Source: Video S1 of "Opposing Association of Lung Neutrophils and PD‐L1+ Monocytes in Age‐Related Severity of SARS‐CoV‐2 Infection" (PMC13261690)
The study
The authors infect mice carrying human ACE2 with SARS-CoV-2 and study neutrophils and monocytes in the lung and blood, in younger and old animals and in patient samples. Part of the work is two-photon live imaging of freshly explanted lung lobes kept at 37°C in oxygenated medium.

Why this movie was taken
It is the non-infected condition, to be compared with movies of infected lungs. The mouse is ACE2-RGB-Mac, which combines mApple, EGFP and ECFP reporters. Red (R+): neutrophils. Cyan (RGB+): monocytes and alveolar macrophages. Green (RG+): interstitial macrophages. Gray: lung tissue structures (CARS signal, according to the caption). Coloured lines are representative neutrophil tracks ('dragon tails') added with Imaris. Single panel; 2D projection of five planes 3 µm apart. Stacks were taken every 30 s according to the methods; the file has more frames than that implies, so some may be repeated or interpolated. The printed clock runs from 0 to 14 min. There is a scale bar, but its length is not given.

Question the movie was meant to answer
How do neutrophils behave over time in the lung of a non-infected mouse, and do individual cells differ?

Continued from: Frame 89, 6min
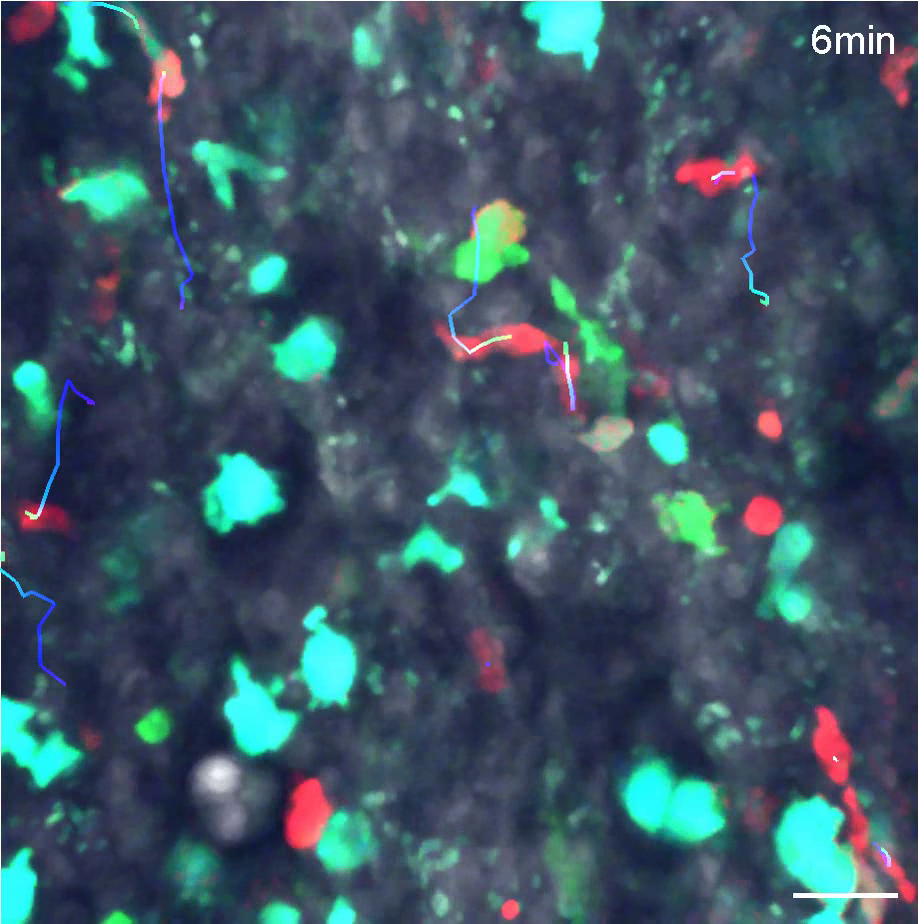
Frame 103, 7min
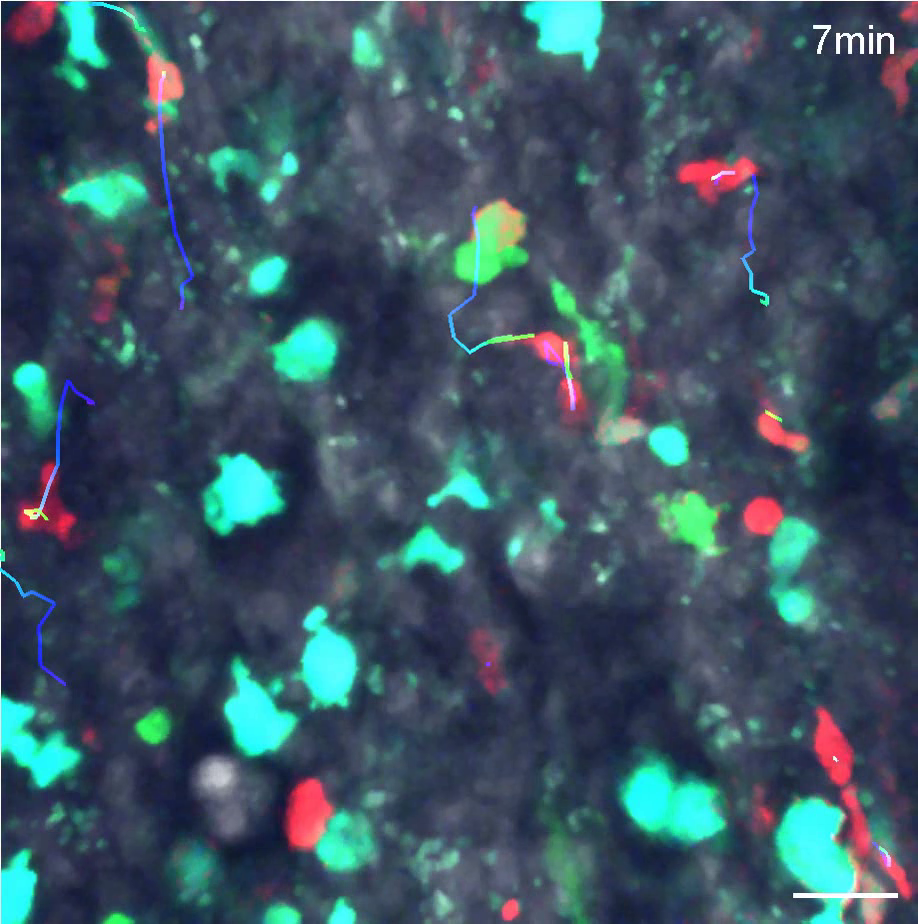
The curved neutrophil finally turns probing into travel. Over two steps, its mApple gathers at the front beside the elongated macrophage, the trailing part thins to a strand, and the strand then disappears. This fits a rear contracting, probably by myosin, behind a protrusion that has held. Its neighbour shifts downward and is now separated only by a narrow neck, so they may be sharing a path, although overlap still makes the boundary uncertain.

At the upper left, the former fast migrator stays stalled while the mixed-reporter cell squeezes past it: its thin process still reaches the neutrophil from the field edge, and its tip now emerges on the other side. On the left, the re-entering neutrophil sprouts an arm back along its earlier route while keeping its lower lobes, consistent with branch-testing. On the right, the compact mApple cell near the spiky macrophage elongates but moves only a small fraction of a scale bar, and it carries a separate track, so the fast dash I suggested now looks less likely than a different cell entering the planes.

The V-shaped triple-reporter cell becomes an arch with detached-looking pieces, possibly joined out of plane. Round neutrophils remain fixed.

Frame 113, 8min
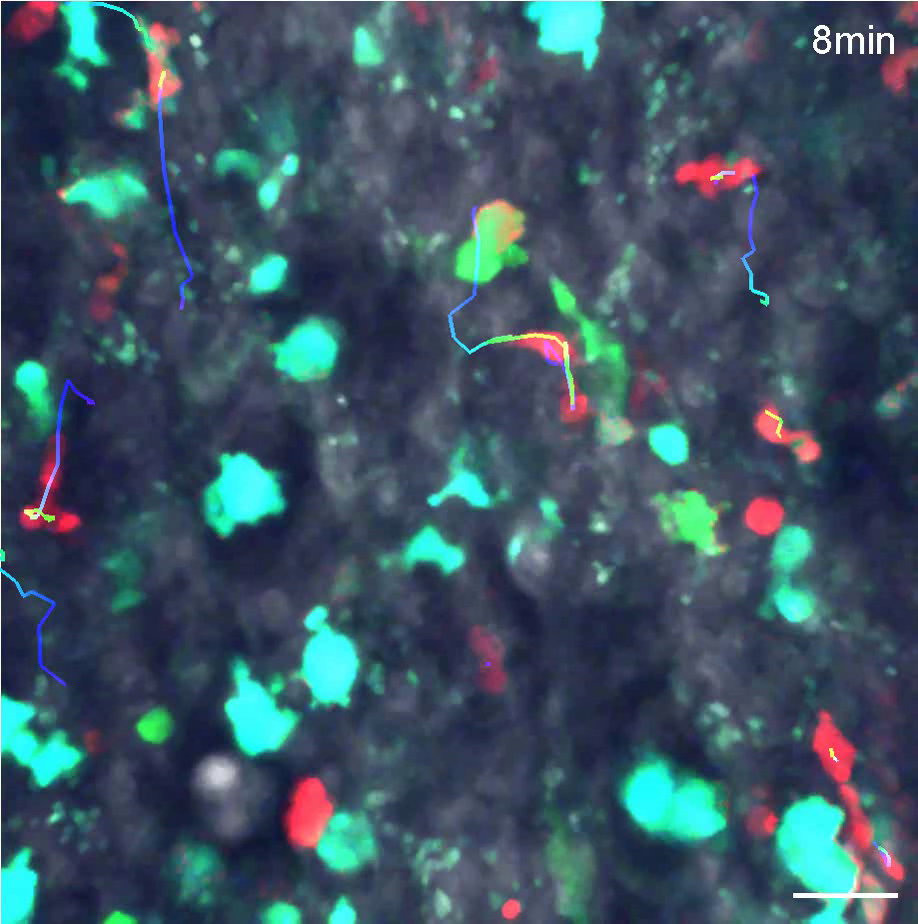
Neutrophils keep deforming in this interval, but few gain ground. The cell near the spiky macrophage now spreads into two rounded lobes joined by a narrow neck: its front lobe moves away while the rear lobe stays put. This suggests that part of the cell has squeezed through a tight point, perhaps a capillary segment, with the stiffer nucleus possibly still behind, although two overlapping cells could look similar.

Beside the elongated macrophage, the curved neutrophil draws out again, with a tapered end pointing back along its old route. My note that it had turned probing into travel was too strong; its advance has paused. The neighbour below rounds into a smaller body and the neck between them thins, so they are not clustering.

At the upper left, mApple appears ahead of the stalled migrator, along its original heading, but the mixed-reporter cell's process crosses the gap between them, which favours a second neutrophil over a new protrusion. The mixed-reporter cell now shows a small body on the far side, so it is passing over or under these neutrophils. The left neutrophil's arm lengthens and narrows along its earlier route. Round neutrophils remain fixed, so differences between cells persist.

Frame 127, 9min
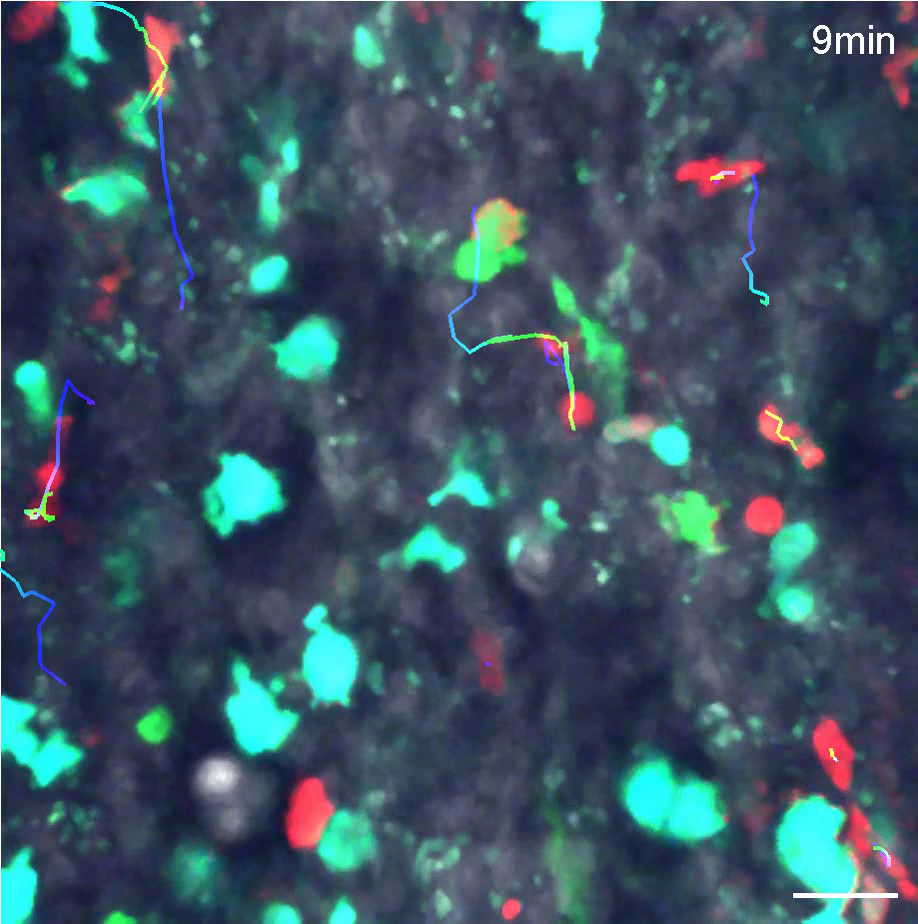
Neutrophils now pull in side branches and move their contents along one axis, over roughly two imaging steps. The left neutrophil first dims its lower side lobe, then loses it and gathers its body into the arm pointing back along its earlier route. This suggests one branch has won, though lobes tilting out of plane would look similar.

Near the spiky macrophage, the neck between the two lobes thickens as the front edges onward, supporting one cell squeezing its bulk through a tight point. Beside the elongated macrophage, the upper mApple body shrinks to a spot while the lower one enlarges and rounds. Contents may have passed through the neck, so my two neighbours could be one cell, unless the upper one left the planes.

At the upper left, the mixed-reporter cell completes its passage: its process ahead of the stalled neutrophil fades while a larger body builds behind it, and a track from the field edge follows the same path. This is the clearest movement by a possible monocyte so far. At the lower right, the chain now parts, favouring several cells. The arched triple-reporter cell gives up its arch and lengthens into a rod; the pale mixed-reporter cell again stretches toward its oval neighbour. Round neutrophils remain fixed.

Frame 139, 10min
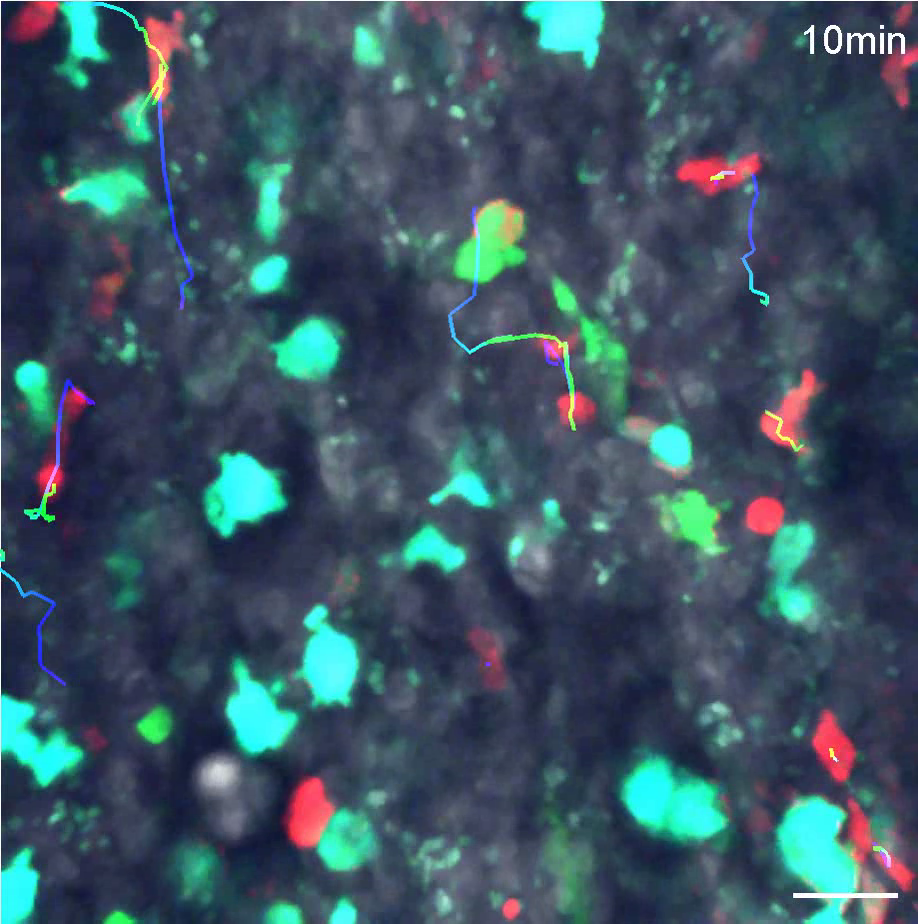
Neutrophils swap one leading edge for another here without gaining much ground, over about two imaging steps. The cell near the spiky macrophage first buds sideways while keeping its advanced lobe, then loses that lobe and drives a long arm out along the bud's direction. Competition between fronts for actin, with myosin retracting the loser, could explain this, though the old lobe may have left the planes. My reading that its bulk was squeezing through a tight point now looks wrong: most of the body stayed behind.

On the left, the neutrophil stretches back almost to where its track began, its tip and rear joined by a thin middle. Its rear lifts away from the old branches, so the winning branch now carries the cell. The lower-right chain's gap widens.

The pale mixed-reporter cell, possibly a monocyte, now shows beyond its oval neighbour too, as if sliding under or around it. Round neutrophils stay fixed, and the former fast migrator barely changes.

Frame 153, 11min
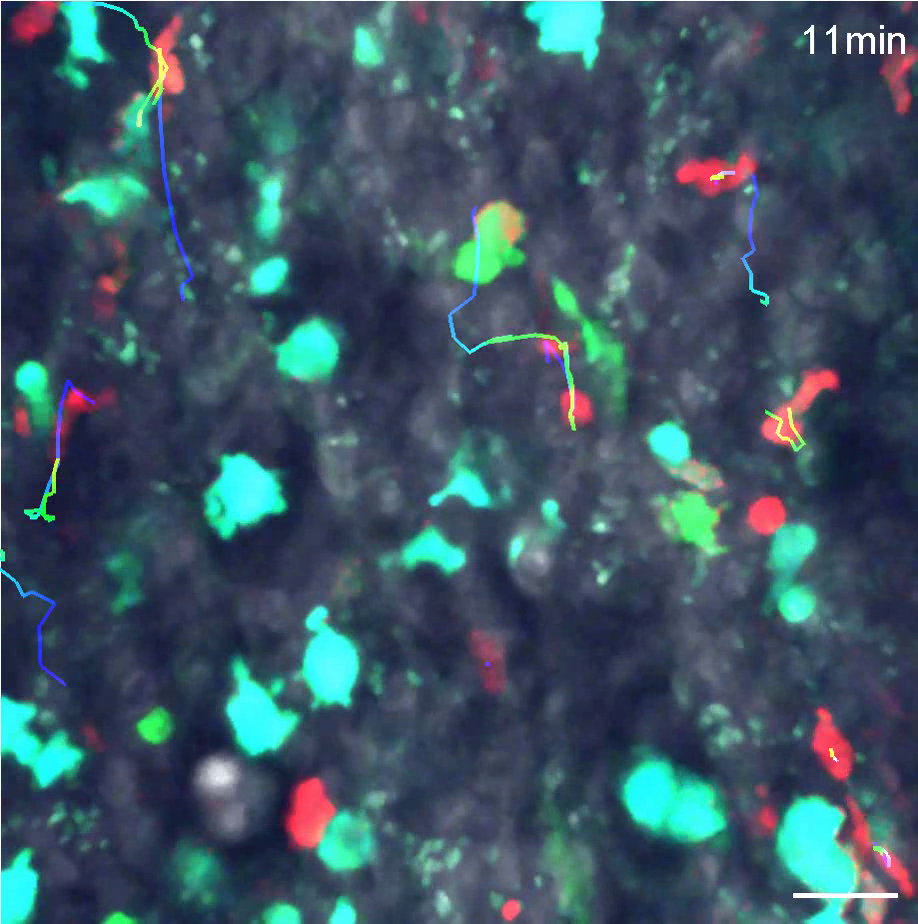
Two cells turn stretching into displacement here, over about two imaging steps. The pale mixed-reporter cell, possibly a monocyte, first shrinks to a small spot on the near side of its oval neighbour while its bulk builds on the far side. The spot then disappears, and the cell lies wholly between that neighbour and the spiky macrophage. This supports my idea that it was passing under or around the oval cell, with rear contraction completing the move, and its earlier stretching toward that neighbour now looks like probing of this route.

The left neutrophil gives up its lower bulb and gathers near where its track began, so it has nearly retraced its path. It already sends a faint arm sideways, and a separate mApple spot shows beside the neighbouring triple-reporter cell.

Near the spiky macrophage, the neutrophil's arm lengthens and swells at its tip while the rounded body stays behind. At the upper left, the mApple resolves into a rounded cell and a slimmer one ahead of it, supporting two neutrophils, and the mixed-reporter cell that passed them begins to stretch onward toward the stellate triple-reporter cell. Round neutrophils remain fixed.

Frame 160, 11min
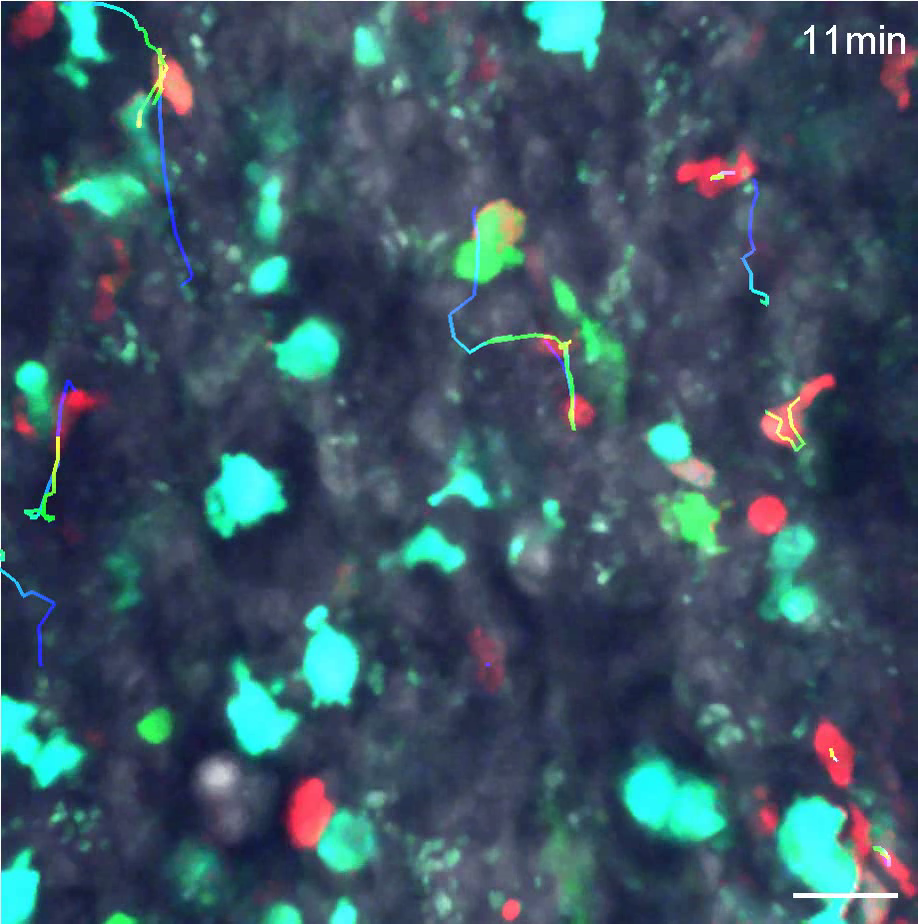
Neutrophils mostly pull in their extensions here, in what looks like one imaging step, with little ground gained. At the upper left, the slim mApple body ahead of the former fast migrator disappears, leaving one compact oval. Because its outline was separate, it was probably a second neutrophil leaving the planes rather than the migrator's own front retracting. The oval meanwhile slips about a fifth of a scale bar against its original heading, so its stall shows no sign of ending in forward travel. The mixed-reporter cell beside it stretches a thin process as far as the stellate triple-reporter cell, probably probing the way ahead.

Near the spiky macrophage, the neutrophil's swollen arm tip thins to a point while its body broadens at the base. Its contents have probably drawn back, so the long arm has not carried the cell forward. At the lower right, the upper neutrophil also rounds off its pointed end.

The left neutrophil brightens near its track's start without relocating. The pale mixed-reporter cell compacts beside its oval neighbour, consistent with pausing after its passage. Round neutrophils remain fixed.

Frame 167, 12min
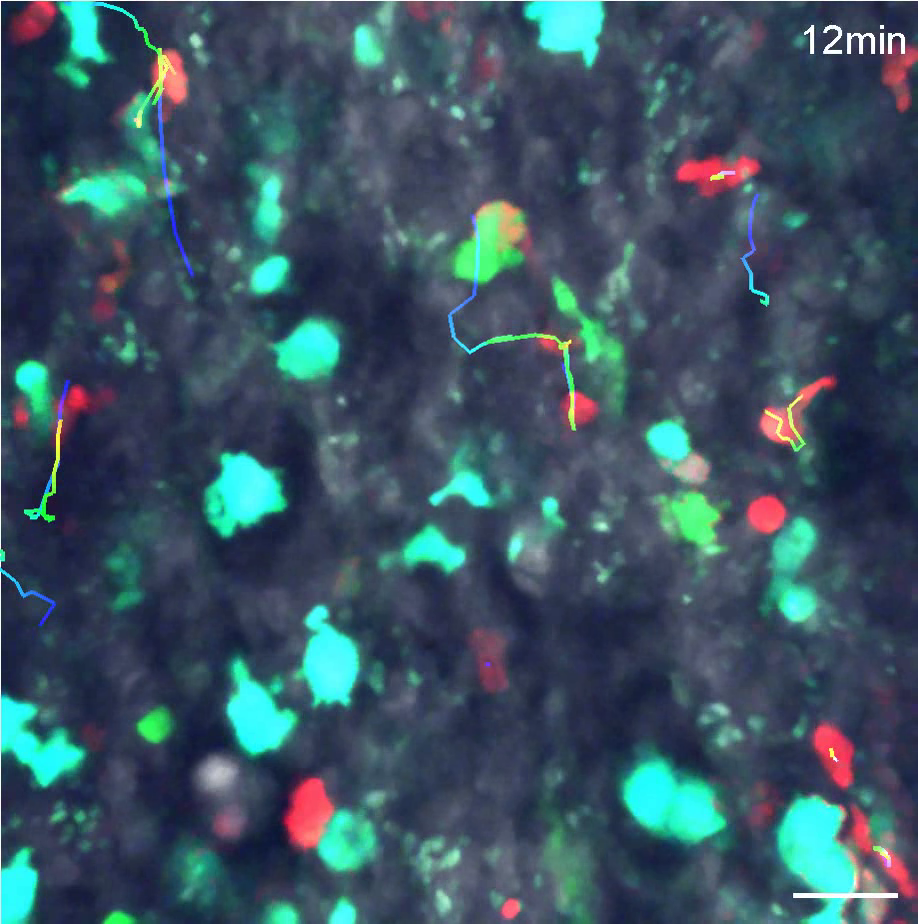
Most neutrophils hold their ground in this single imaging step, making small cortical adjustments rather than travelling. The former fast migrator shifts about a tenth of a scale bar along its original heading, undoing part of its last slip, so it is probably rocking in place between weak opposing fronts. The lower neutrophil beside the elongated macrophage changes from round to blunt-pointed on the side facing that macrophage, probably a new protrusion, but its body stays put. On the left, the neutrophil largely loses its sideways arm and compacts, so this latest probe did not take hold. The neutrophil near the spiky macrophage keeps its arm with no clear gain.

The mixed-reporter cell at the upper left, possibly a monocyte, pushes its tip just past the stellate triple-reporter cell, so its probe is holding while the neutrophils' fail. The pale mixed-reporter cell finishes rounding beside its oval neighbour, supporting a pause after its passage. A dim mApple spot appears at the lower left beside a pale CARS-bright body, perhaps a neutrophil edge rising into the planes. Round neutrophils remain fixed, and nothing here suggests clustering.

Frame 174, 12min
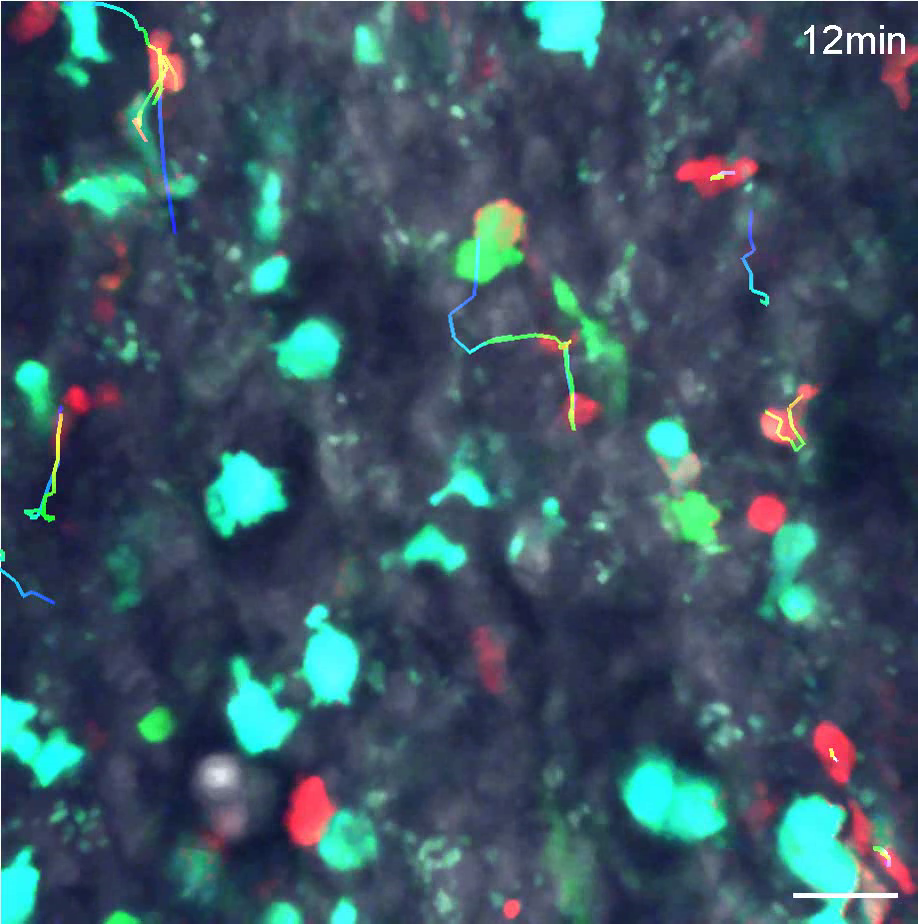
Neutrophils exchange protrusions again here without travelling, over about one imaging step. Near the spiky macrophage, the neutrophil pulls back most of its long arm while its rounded body stays put, so this front was probably a failed probe; rear-type contraction by myosin has probably won over actin growth at the tip. At the upper left, an mApple lobe returns ahead of the former fast migrator, along its original heading. The two outlines are distinct, so the second neutrophil has probably come back into the planes.

On the left, the neutrophil's sideways lobe becomes distinct again beside its compact body, so I dismissed that probe too early, while the separate mApple spot next to the triple-reporter cell vanishes, probably out of plane. The dim neutrophil near the field's centre narrows from a broad block to a slim, slightly brighter body.

The mixed-reporter cell's tip beyond the stellate triple-reporter cell swells into a lobe while a faint strand still leads back toward the stalled neutrophil, as if the cell is pouring through a narrow path. The pale mixed-reporter cell loses its round outline and edges between its oval neighbour and the spiky macrophage, so its pause was brief. Round neutrophils remain fixed.

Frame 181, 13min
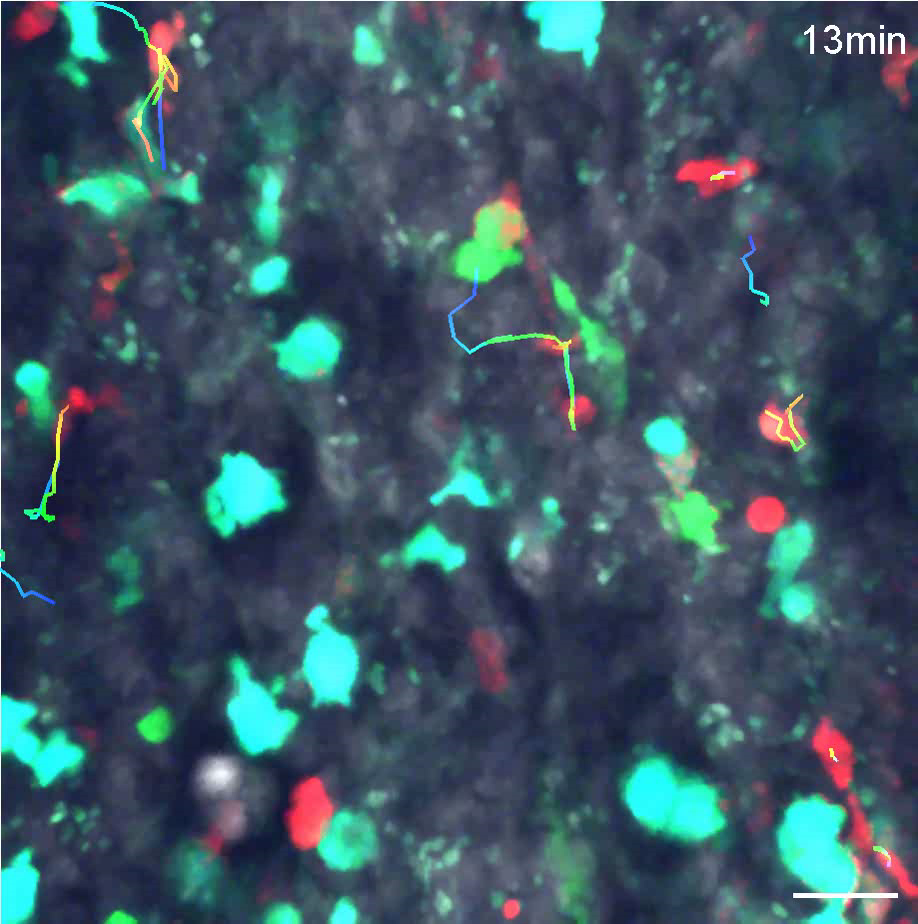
Neutrophils split between retracting and reconnecting in this single imaging step. The one near the spiky macrophage pulls in the last of its arm and is now a compact body, completing the failed probe. The lower neutrophil beside the elongated macrophage also shrinks, by contraction or by sinking out of plane. At the upper left, the mApple bulk shifts roughly a fifth of a scale bar along the migrator's original heading as the rounded oval fades and the body ahead of it grows. This could be one cell resuming its advance, but two neutrophils exchanging brightness through the planes fits better.

At the lower right, the upper neutrophil sends out a tail that closes the gap in the chain. The several-cell reading is therefore less secure: the cells may have touched, or a thin bridge may have thickened.

An mApple tip appears beyond the rounded interstitial macrophage while a faint strand strengthens toward the elongated one, possibly a neutrophil stretched behind them. The mixed-reporter cell's lobe beyond the stellate triple-reporter cell broadens at its end. The pale mixed-reporter cell thins into a wedge reaching the spiky macrophage, probably squeezing onward. Round neutrophils remain fixed.

